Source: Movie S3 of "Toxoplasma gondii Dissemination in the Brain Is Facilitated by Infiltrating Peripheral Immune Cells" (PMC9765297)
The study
The authors film the brains of living, infected mice by two-photon microscopy through a cranial window, to ask how this intracellular parasite behaves in brain tissue during acute infection, both as single extracellular parasites and inside host cells.

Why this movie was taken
It is part of the basic description of parasites in the brain, at 9 days after intraperitoneal infection with type II tachyzoites. The mouse expresses eGFP-claudin-5 (green), a tight junction protein fusion under the endothelial Tie2 promoter, which outlines blood vessels. Parasites express tdTomato (red). The paper identifies the red object followed here as a vacuole of parasites within an infected cell in the brain parenchyma; the host cell itself carries no label in this movie. Single field of view. Volumes were imaged about every 0.5 to 1 min, for 15.5 min in total (18 frames). No clock or scale bar is visible in the frames supplied.

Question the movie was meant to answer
What do the position and shape of a parasite vacuole inside an infected cell do over minutes in the living brain, relative to the vessels?

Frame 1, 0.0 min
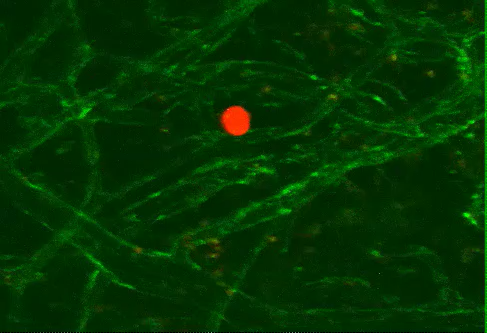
Toxoplasma tachyzoites have crossed into this brain and are growing inside a host cell among the blood vessels. Endothelial cells carrying eGFP-claudin-5, a protein of the tight junctions that seal the blood-brain barrier, outline a branching vessel network; the unlabelled spaces between hold neurons, glia and any immune cells that have entered.

From other work, a tachyzoite invades by actin-myosin gliding, encloses itself in a parasitophorous vacuole and divides there roughly every 6 to 10 hours until the parasites egress. Growth by division should therefore be negligible in 15 minutes. Parasites inside an intact vacuole cannot glide through tissue, so sustained displacement relative to the vessels would point to the unseen host cell carrying them, whereas dispersal into separate parasites would suggest egress.

At the start, the tdTomato parasites form one compact, nearly round, smooth-edged mass, consistent with an intact vacuole. The signal is too saturated to count parasites. The mass sits in a gap between vessels, just beside a thin one, although apparent contact could reflect overlap in depth. Its roundness does not identify the host: a stationary resident cell or a motile leukocyte remains possible. The faint spots elsewhere, many with signal in both channels, are probably autofluorescent cells or material rather than parasites.

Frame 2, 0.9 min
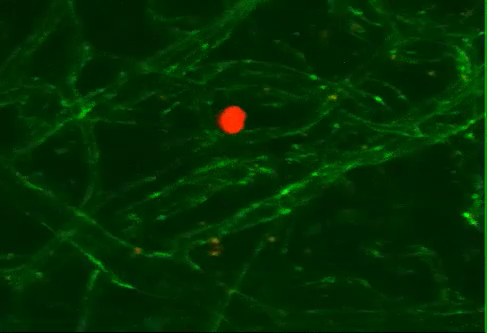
The infected cell is not clearly migrating yet. The centre of the tdTomato mass has shifted by roughly an eighth of its diameter while claudin-5 landmarks have stayed in place, so tissue drift is not the cause. Most of the shift, however, comes from the outline shrinking: its leading side advanced by less than a tenth of a diameter, whereas its opposite side drew in by about twice as much. That is too little to tell a cell starting to crawl from a vacuole shifting inside a stationary host, or from a change in the depth sampled.

The parasites remain together, with no sign of dispersal or egress. The mass has a shallow notch on the side that drew in, making it slightly less smooth. Pressure from the host's nucleus or contracting cytoskeleton could dent a soft vacuole this way, as could parasites rearranging inside it; none of these is visible. The smaller outline is not evidence of parasite loss, because vessels and autofluorescent spots changed brightness too, as a small change in depth would cause.

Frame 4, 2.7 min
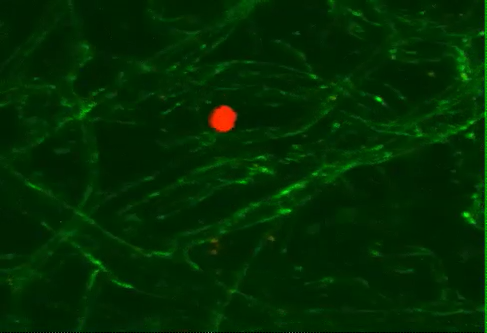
The infected cell has probably begun to migrate, taking its parasites with it. During the first minute of this interval the tdTomato mass made no headway, slipping back slightly while lengthening into a tilted oval; it then advanced by roughly 0.4 of its diameter and rounded up again. The advance runs roughly along the thin vessel, while claudin-5 landmarks barely shifted, which makes a case for local transport over tissue drift.

Stretching before the step suggests that force is squeezing or pulling a soft vacuole. In motile leukocytes, actin extends the front and myosin contraction brings up the rear and bulky contents, so progress is often stepwise. Here the long axis lay well off the direction of the step, by about 65 degrees, so a simple pull from the front does not explain the shape, and the host's edges are unlabelled. Net travel is still only about half a vacuole width, so repositioning inside a large stationary cell remains possible.

The parasites stay in one compact mass. Rapid recovery of its rounder outline argues for temporary deformation rather than growth or egress.

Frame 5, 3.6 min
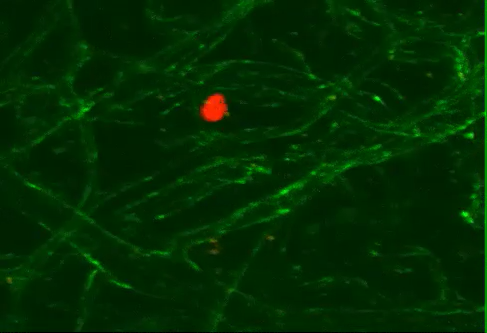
The infected cell is probably still migrating, and its parasites have made their largest step so far. In under a minute the tdTomato mass moved about half its diameter, while nearby claudin-5 landmarks shifted only slightly. Total travel is now about one vacuole width, so repositioning inside a stationary host looks less likely, though a large cell could still allow it.

This step runs more across the gap between the thin vessels than along them, ending closer to the vessel on the far side. That weakens my earlier impression that the path follows a vessel.

The vacuole has lost its roundness again and is egg-shaped, with its narrow end tilted off the direction of travel. Uneven squeezing by the host's cytoskeleton or surrounding tissue could do this, but neither is visible. A small spot with signal in both channels now shows at its trailing side, perhaps autofluorescent material uncovered by the move or carried by the host. It is not good evidence of an escaping parasite, and the rest stays compact.

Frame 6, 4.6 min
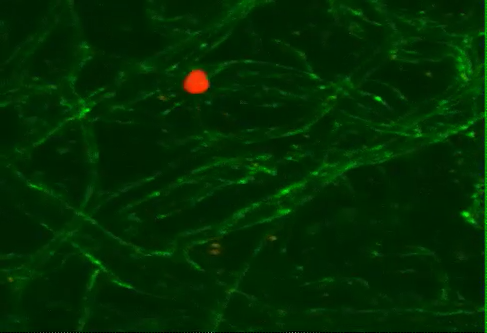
The infected cell is now very probably migrating, because its parasites have travelled about 1.2 vacuole widths in roughly a minute, the longest step so far, while claudin-5 landmarks barely moved. Repositioning inside a stationary host is harder to sustain over this distance. If the vacuole were about 10 µm across, the speed would be near 12 µm/min, within the range reported for motile leukocytes. That is only a guess, as there is no scale bar.

The host has carried the mass to the end of the arching thin vessel. The parasites overlap its claudin-5 signal, but contact, or entry into the vessel, cannot be inferred from a projected overlap.

The vacuole has changed from an egg to a smoother dome, broader and flatter at the rear, again recoiling as a soft, intact compartment would. The small spot at its trailing side seems to have stayed behind, much dimmer, so it was probably stationary autofluorescent material rather than something the host carried. No parasites disperse.

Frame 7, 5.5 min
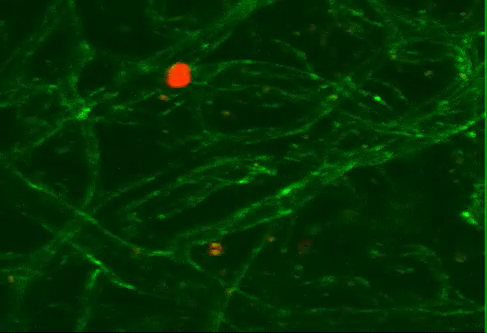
The infected cell is almost certainly still migrating, but has slowed and turned. It carried its parasites another three-quarters or so of a vacuole width in about a minute, on a heading roughly 35 degrees away from the last step, while neighbouring claudin-5 landmarks stayed in place. The path so far adds up to roughly three vacuole widths, hard to explain by repositioning inside a stationary host.

The parasites have moved beyond the end of the arching thin vessel, so the host did not stop there. Mixed signal on their leading edge may be claudin-5 overlapping in depth and does not show vessel entry. Free transport in blood would be far faster, but crawling inside a vessel would not. The paper's parenchymal placement fits better.

The vacuole has changed from a dome to a slightly tall, rounded block, probably as forces from the host and tissue shift. It stays compact, with no sign of egress. The brighter spot near its path was already there and has not moved; similar brightening elsewhere suggests a small depth change, not released parasites.

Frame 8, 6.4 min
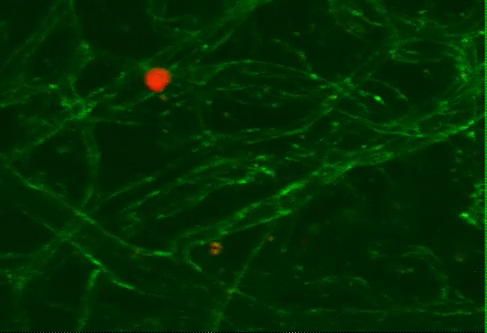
The infected cell is still on the move, with no sign of settling: it carried its parasites another 0.85 or so of a vacuole width in about a minute, while neighbouring claudin-5 landmarks stayed in place. That pace is similar to or slightly faster than the last step, so the earlier slowing was not the start of a stop. Total travel is now nearly four vacuole widths, as expected of a motile host such as a leukocyte, though its identity remains unproven.

The host has brought the vacuole among the claudin-5 strands of a wider, oblique vessel. Projection cannot show whether it lies above, below, against or inside that vessel.

The vacuole has rounded up from a block, with a slight taper on one side, and stays whole, so the parasites are still being carried together. The small spot it passed is dimmer but has not moved, supporting stationary autofluorescence. A modest depth change, suggested by altered vessel detail, may contribute to both differences.

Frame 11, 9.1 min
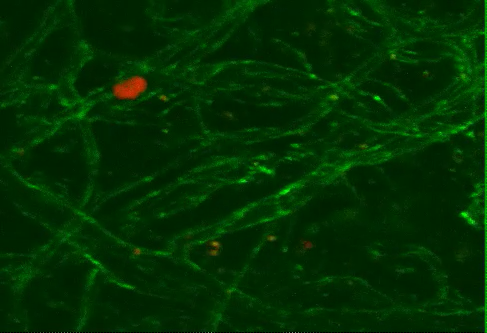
The infected cell first slowed and then turned, and it is now probably squeezing along the oblique vessel with its parasites drawn out into their longest shape so far. The vacuole moved only about a third and then a quarter of its width in the first two minutes, so the steady pace I described at 6.4 min did not last. It then covered about two-thirds of a width in the last minute, turning toward the vessel's branch point while claudin-5 landmarks held still.

The vacuole was round, became a tilted oval as the cell slowed, its long axis already lying close to the direction it took next, and is now a notched, two-lobed bean nearly twice as long as wide, parallel to the vessel strands. A motile host pushing through a narrow space, perhaps alongside the vessel, could deform a soft vacuole this way. Two adjoining parasite clusters sliding past each other would look similar. The lobes remain joined, so this is not evidence of egress.

The vacuole's tdTomato has faded by about a fifth in peak brightness since 6.4 min, although small mixed-signal spots across the field brightened in the last minute. The host is therefore perhaps moving in depth rather than losing parasites. A separate small tdTomato body, without matching claudin-5 signal, has brightened about eight vacuole widths away. It could be a lone parasite coming into the imaged depth, but it is too far off to have come from this vacuole in the interval.

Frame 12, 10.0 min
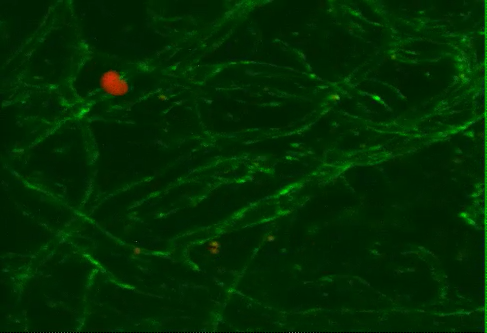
The infected cell has turned again and is now probably leaving the oblique vessel, taking its parasites toward the unlabelled gap ahead. The vacuole moved another half to two-thirds of its width in about a minute, similar to the previous step, while claudin-5 landmarks held still. This heading veers away from the branch point, so my reading at 9.1 min of a cell squeezing along the vessel was probably too specific.

The vacuole's long axis has swung from parallel with the vessel strands to nearly across them, and it is now a kidney shape with a notch on its trailing side. Claudin-5 signal lies in that notch, so the soft vacuole may be bending around a vessel strand. Overlap in depth, or a dent made by the host's unseen nucleus, could look the same. The two lobes have largely merged into one outline, which argues against the parasites separating. Many small spots dimmed together, again suggesting a depth change.

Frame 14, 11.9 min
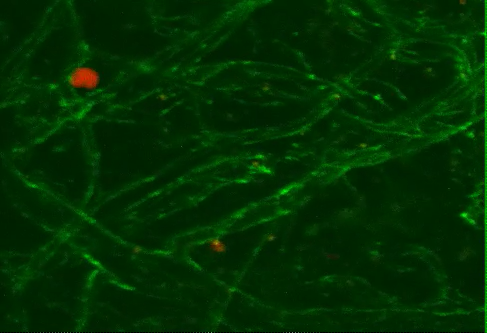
The infected cell kept migrating, crossing the unlabelled gap and then turning back toward its vessel border. It carried its parasites about 0.6 of a vacuole width into the gap in the first minute, then 0.7 or so on a new heading that brought them over the curved vessel on the far side. Claudin-5 landmarks shifted far less. Repeated turns without a pause fit a motile leukocyte exploring tissue, though vessel contact cannot be judged in projection.

The vacuole rounded up as it left the claudin-5 signal in its notch, which stayed behind, so that signal belonged to a stationary vessel. It then lengthened along its path, with a new notch on its flank where no clear claudin-5 is visible. That weakens my suggestion of bending around a strand; the host's nucleus or the arrangement of parasite clusters is at least as likely. The mass remains whole, with no egress. Spots brightened across the field, again suggesting a depth change.

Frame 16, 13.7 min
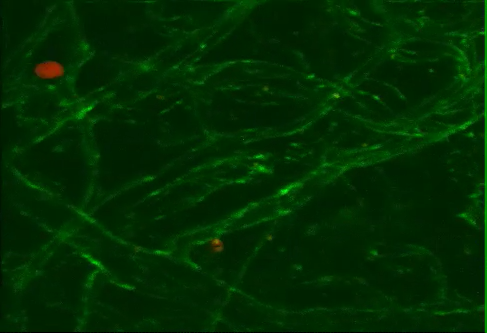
The infected cell has crossed the curved vessel without stopping and carried its parasites into the unlabelled tissue beyond it. The vacuole advanced about 0.65 of its width, then 0.8 on a heading turned away from the vessel junction, while claudin-5 landmarks barely moved. Mid-crossing, mixed signal inside the mass lay where the vessel runs. Once the mass had passed, the claudin-5 line reappeared without a visible gap. The host therefore probably passed above or below the vessel, and crossing its line argues against crawling along inside it. This fits the parenchymal placement and suggests that this vessel neither guided nor trapped the cell.

The vacuole lost its notch, tapered toward the junction as it crossed, then became a smooth, flattened oval with its long axis within about 30 degrees of travel. Traction and squeezing by the motile host probably reshape it, though rotation of an uneven mass could contribute. The parasites remain together. The mass looks dimmer now, but without dispersal this more likely reflects depth or image processing than parasite loss.

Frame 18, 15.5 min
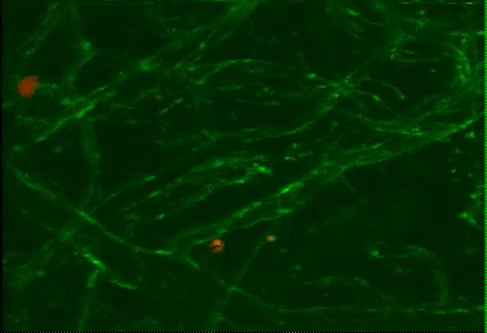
The infected cell is still migrating when the movie ends, and it has turned twice more without stopping. It carried its parasites about 0.55 of the vacuole's starting width on a heading turned roughly 40 degrees from the last step, then a similar distance after a sharper turn of about 60 degrees, while claudin-5 landmarks barely moved. Adding up the steps gives a path of roughly nine starting widths, with stalls, faster runs and turns. This supports a motile host, plausibly a leukocyte, though its identity remains unlabelled.

The vacuole shortened from a flattened oval into a dome, tapering toward the direction it took next. The host may have been pulling or squeezing its contents toward a new front before the turn. The vacuole then became rounder again, with a slightly ragged outline and a blunt trailing corner. A short claudin-5 strand now reaches its trailing side, but projection cannot establish contact.

The parasites finish as one compact mass, now dimmer and smaller in outline than at any earlier time. A mixed-signal cluster elsewhere is at its brightest, so general loss of signal does not explain this well; the host may be carrying the vacuole out of the imaged depth, though bleaching could contribute. No egress is visible, so throughout this movie the parasites probably travelled as passengers rather than gliding themselves.

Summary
Toxoplasma tachyzoites grow inside a vacuole within a host cell, where they cannot glide through tissue themselves. Here a motile host very probably carried them through the brain. The claudin-5-outlined vessels stayed nearly fixed, so tissue drift cannot explain the travel.

The tdTomato mass made no clear headway until about 2 min, then accelerated, making its longest step (about 1.1 starting widths) between 3.6 and 4.6 min. By 6.4 min it overlay an oblique vessel. It slowed until about 8 min, sped up and turned by 9.1 min, and was leaving that vessel at 10.0 min. It reached a curved vessel by 11.9 min, passed beyond it by 13.7 min and was still moving at 15.5 min. The path was roughly nine starting widths and the net displacement a little over seven. If the vacuole started about 10 µm wide, a guess without a scale bar, the mean speed would be near 6 µm/min, comparable with T cells in malaria-infected mouse brain (PMC10556561).

The soft vacuole alternated between round, oval, egg, dome, bean and kidney shapes, probably as host and tissue forces shifted. It faded and its outline shrank from about 6 min on, with a plateau between 10 and 13 min, while vessels and other spots did not fade in step. The host may have moved in depth; bleaching could contribute. No parasites visibly dispersed, so there is no evidence of egress.

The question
The movie answers this partly. Position is clear: the frames at 0.0, 3.6, 6.4, 10.0 and 15.5 min show the vacuole travelling far past stationary vessels, at changing speed but with a persistent overall direction. Shape is also clear: it changes within minutes and reversibly, from round (0.0) to egg-shaped (3.6), round (6.4), a bean nearly twice as long as wide (9.1) and kidney-shaped (10.0), while remaining one mass.

The relation to vessels is less certain. The vacuole overlapped several vessels in projection and moved on; the claudin-5 line was unbroken after it passed (13.7 min), suggesting passage above or below. The study's film of an infected cell inside a vessel looks different: that vacuole keeps between the two claudin-5 walls. Contact cannot be judged. Host identity and the forces involved are unseen. A resident microglial host in the same study kept its parasites nearly in place for 40 min, so a stationary ramified microglia like that one is an unlikely host here. Infected microglia can round up and migrate in culture (PMC6436526), so microglia are not excluded.

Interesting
1. From 8.2 min, whenever the vacuole was clearly elongated, its long axis lay closer to the next step (about 5 to 35 degrees off) than, in most cases, to the step just made. Before the early steps at 2.7 and 4.6 min it lay about 65 degrees off, so this is not a fixed rule. The host may squeeze or pull its bulky cargo toward a new front as it repolarises. Confidence is low to moderate, because there are only six such later frames and sampling is coarse. Labelling host membrane, nucleus and actin, with faster volumes, would test the order.

2. The infected cell kept a fairly straight course, with net displacement about four-fifths of its path despite turns of 30 to 70 degrees, and was not held at the vessels it crossed. This could reflect directional cues or simply a short observation. Confidence is moderate for the track and low for the cause. Comparing many infected and uninfected labelled leukocytes, with chemokine receptor blockade, would help.

3. Far from the track, a small body with tdTomato but no matching claudin-5 signal appeared at 5.5 min, was brightest at 9.1 min and was nearly gone at 10.0 min; a faint rod-shaped one lay about a vacuole width away at 11.9 min. This could be a lone tachyzoite moving through the imaged depth, or two unrelated objects. Its distance rules out recent release from the tracked vacuole. Confidence is low. Faster, deeper volumes and parasite antigen staining would help.

4. A cluster with signal in both channels, near a vessel loop away from the track, brightened about twofold at 5.5 min, then fluctuated, shifted slightly and changed shape by about 11.9 min, and was brightest at 15.5 min. It could be an autofluorescent phagocyte or a cell holding parasite debris; depth changes could explain much of the brightening. Confidence is low. Spectral imaging and uninfected controls would distinguish these.

